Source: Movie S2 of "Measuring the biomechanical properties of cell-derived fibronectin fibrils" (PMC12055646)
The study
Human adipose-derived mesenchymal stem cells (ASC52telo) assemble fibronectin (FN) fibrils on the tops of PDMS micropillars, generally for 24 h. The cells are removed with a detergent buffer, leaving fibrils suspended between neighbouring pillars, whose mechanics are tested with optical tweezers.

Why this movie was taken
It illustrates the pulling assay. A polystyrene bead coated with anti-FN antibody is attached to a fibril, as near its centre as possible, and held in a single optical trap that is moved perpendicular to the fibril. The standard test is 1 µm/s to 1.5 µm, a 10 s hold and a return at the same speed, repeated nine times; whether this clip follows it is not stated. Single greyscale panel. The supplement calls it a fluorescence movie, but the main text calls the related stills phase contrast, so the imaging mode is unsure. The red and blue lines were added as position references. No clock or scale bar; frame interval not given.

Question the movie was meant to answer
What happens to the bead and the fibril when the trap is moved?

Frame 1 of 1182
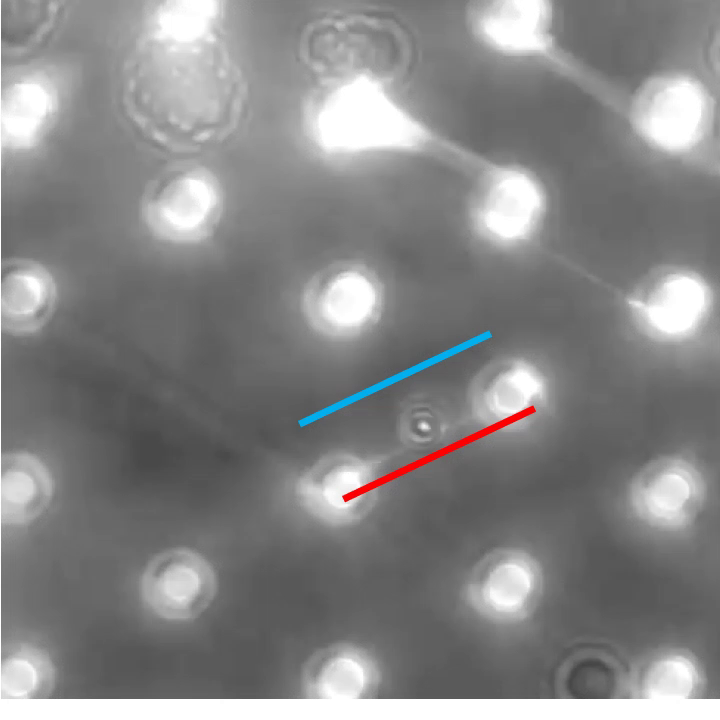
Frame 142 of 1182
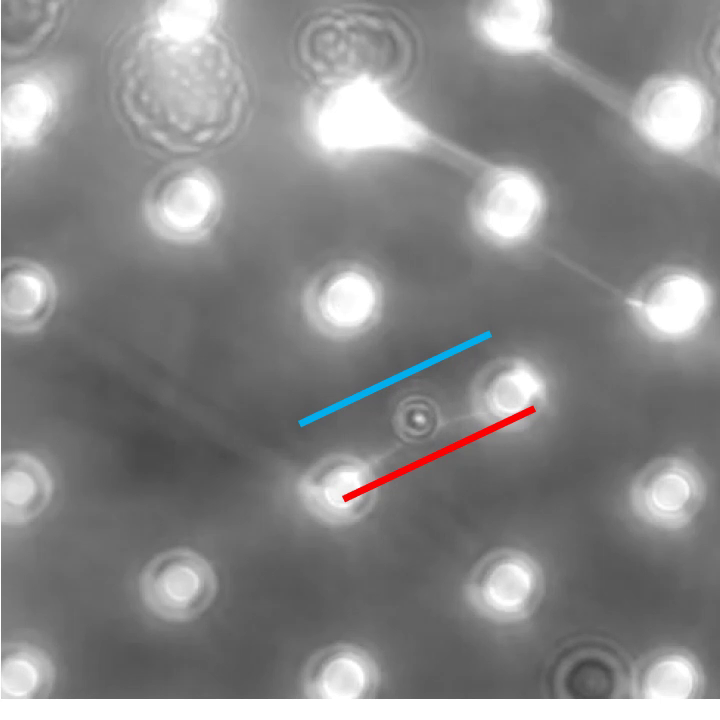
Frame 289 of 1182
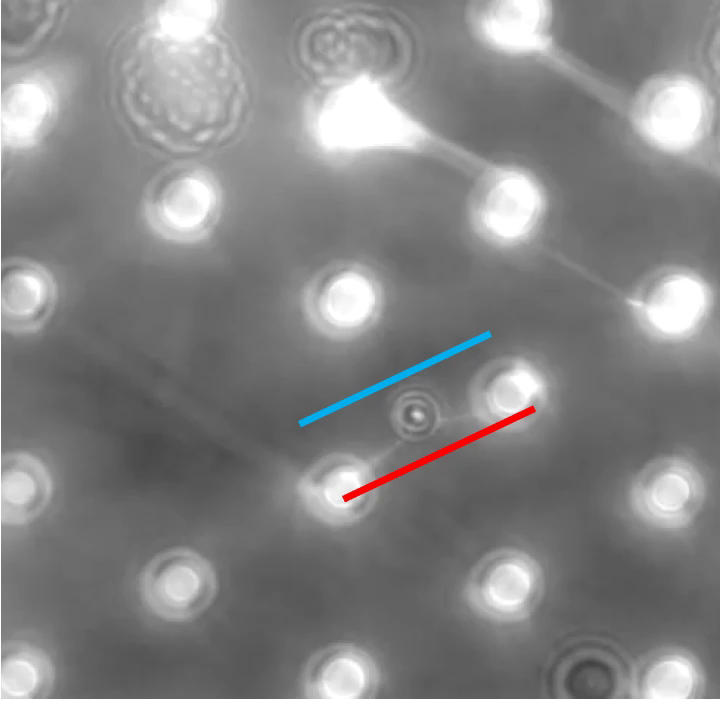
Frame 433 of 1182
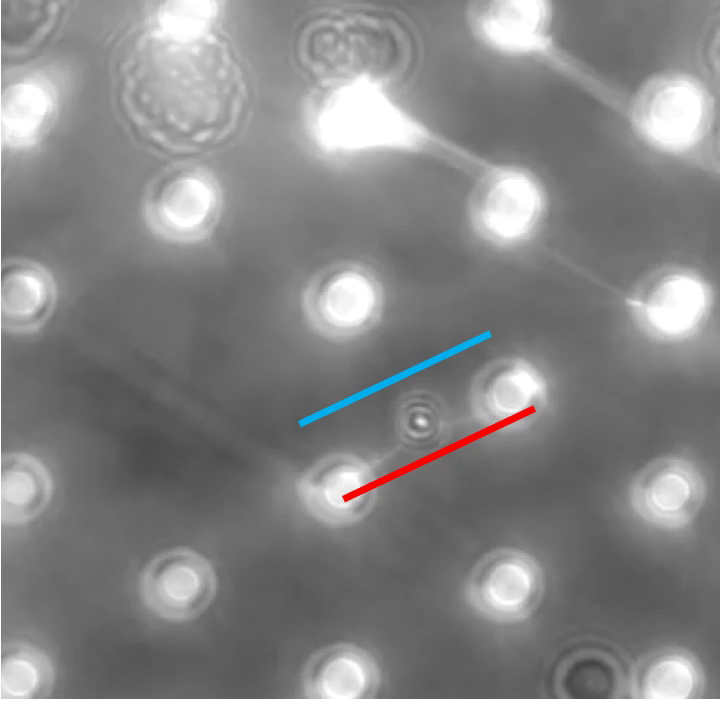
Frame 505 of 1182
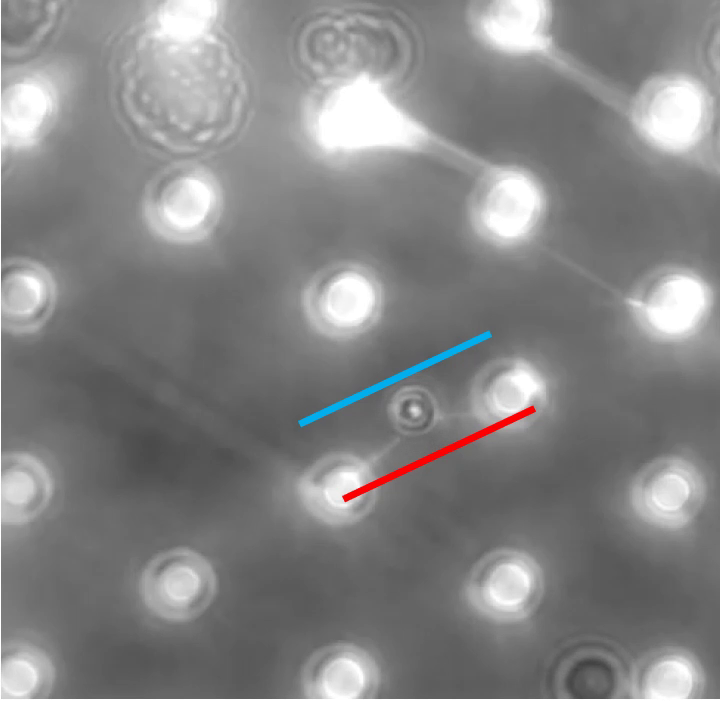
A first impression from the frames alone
A pillar seems to be missing from the array, and the blurred strand runs straight across the empty site into the tested fibril's anchor. The other pillars in view form a regular staggered lattice. One expected site, the nearest neighbour of the tested fibril's anchor on its far side, has no in-focus pillar top. The broad out-of-focus strand lies along that lattice row and passes over or under the vacancy, apparently spanning about two pillar spacings. The notes saw the strand but not the vacancy. Guesses: the cells bridged a fabrication defect; traction collapsed or tore a pillar and the strand marks where it was pulled; or the strand is itself a toppled pillar lying below focus. In each case the anchor pillar may carry a load the other anchor lacks, so the two ends of the tested fibril may not be mechanically equivalent.

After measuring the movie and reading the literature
One pillar is missing beside the tested fibril
One post in the rubber array is absent beside the fibril being tested and a faint blurred strand crosses the gap towards the post holding that fibril; this looks like an ordinary flaw in the array, and no effect on the test was detected.

What cannot be tested here comes first. There is no z-stack, pre-seeding image, fibronectin label or cut, so why the pillar is missing, when it was lost and what the strand is made of remain open.

The first reader was right about the pixels. One of 20 lattice sites in the field has no pillar top: 4 grey levels of contrast against 79 to 128 at the other 19. Movie S1 is the same field, and the same site is empty there while 17 of 18 sites are filled. That argues against a focus effect, but it is one vacancy seen twice.

The strand is real too. A blurred ridge is fitted in 13 of 13 windows from near the far-left pillar to the anchor. Among 26 other neighbour pairs the fit passes in 7 of 104 windows, though it also misses sharp bundles. In S1 only the half near the anchor can be measured, 5 of 6 windows. With SEM spacing and the 1.5 µm stroke as consistent scales, the strand is about 20 µm long (inference).

My first choice, about 50%, is an out-of-focus bundle of matrix or cell residue. It brightens towards the anchor, and the paper reports fibrils to non-nearest neighbours and shows a strand over about two spacings in Figure 2B. Against this, fibrils are said to lie almost entirely in the top plane, and this one is blurred and faint. A floor crease, about 30%, is a serious rival, since SEM shows such wrinkles between pillar bases. A toppled pillar could explain at most the brighter half, because features are only 10 µm tall.

Does it matter for the test? The strand-side anchor sits about 6 px towards the strand, but scatter is 4 to 5 px and the other anchor deviates as much in S2. A corrected motion test first gave a worrying result: 0.146 px per stroke for this anchor against 0.030 for the other. Splitting the patch showed this to be the fibril moving at the pillar's edge. The pillar cores move 0.013 and 0.015 px, with errors of about 0.025, and an added 0.2 px shift is recovered. So no difference between the ends was detected, within what compressed video can show. A steady pre-load would not appear in this test.

The source paper does not mention this gap in the passages read, and Figure 4 crops it out. Fallen pillars in such arrays are familiar from its SEM and from PMC6379512. What remains new is small: one tested fibril beside one gap with an unidentified strand.

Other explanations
1. Strand is a crease of the PDMS floor (about 30%). FOR: SEM shows floor wrinkles running between pillar bases; faint stripe trains are visible by eye around the tested pair in both movies; blur fits a low object. AGAINST: no other of 26 neighbour rows gave a ridge in more than 1 of 4 windows; stripe angle and period could not be measured cleanly.
2. Strand is the toppled pillar (about 12%). FOR: bright core with dark flanks about 35 px apart (about 2.5 µm), near pillar width; near half brighter; knob near the site. AGAINST: features are 10 µm tall, about 140 px, while the ridge is fitted over about 260 px. It could at most make the near half.
3. Cells pulled the pillar down (below 10%). Nothing in the movie dates the loss; untested.
4. Pillar standing but hidden by focus or display (about 7%). AGAINST: all other sites are clear in both movies.
5. The strand loads or braces the anchor so the two fibril ends differ (not supported). Static: anchor offset from lattice is (-6.5,-1.7) px in S2 and (-5.6,0.2) in S1, towards the strand, which fits a pull; but the other anchor is off by (5.9,-6.7) in S2 and scatter is 4 to 5 px. Dynamic, per 20.7 px stroke: a first pass over the whole patch gave 0.146 px (SE 0.018) for the strand-side anchor against 0.030 (0.022) for the other, which goes against my reading. Splitting the patch traced it to the sector containing the moving fibril, 0.362 (0.026); the pillar core gives 0.013 (0.024) and the patch without that sector 0.018 (0.020), against 0.015 and 0.012 for the other anchor. An added 0.2 px shift was recovered as 0.17 to 0.20. The shift was added after video compression, so motion erased by compression is not excluded. The strand itself: 0.042 (0.060), and there the method recovers only about 0.36 px of an added 1 px, so it is weakly tested.

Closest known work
PMC12055646 (source, opened): same arrays with fallen pillars, floor wrinkles and fibrils beyond nearest neighbours. Left as new: only that one tested fibril sits beside a vacancy crossed by an unidentified strand. PMC6379512 (opened by find): PDMS posts cast from SU-8 masters collapse on peeling and need sonication and critical point drying, so post failure is routine; no strand across a gap. PMC10456646 (abstract only): high polymer pillars collapse by capillary force; no cells. PMC3764044 (abstract only): cells bridge scaffold pores with their own matrix; different scale. Scott 2015 and Lemmon 2009, cited by the source for fibrils on pillars, were not returned by my searches and not read.

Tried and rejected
Early fits crashed or ran out of memory and were redone. The first anchor-motion test included static drawn-line pixels and was biased towards zero; it is withdrawn and replaced by checks. The apparent 0.146 px anchor motion was rejected as movement of the fibril inside the patch. S1 strand fits under the drawn circle are unusable. Ridge scan of neighbour pairs in a check was dominated by halos; replaced by a check, which itself misses sharp bundles. Stripe orientation was inconclusive.

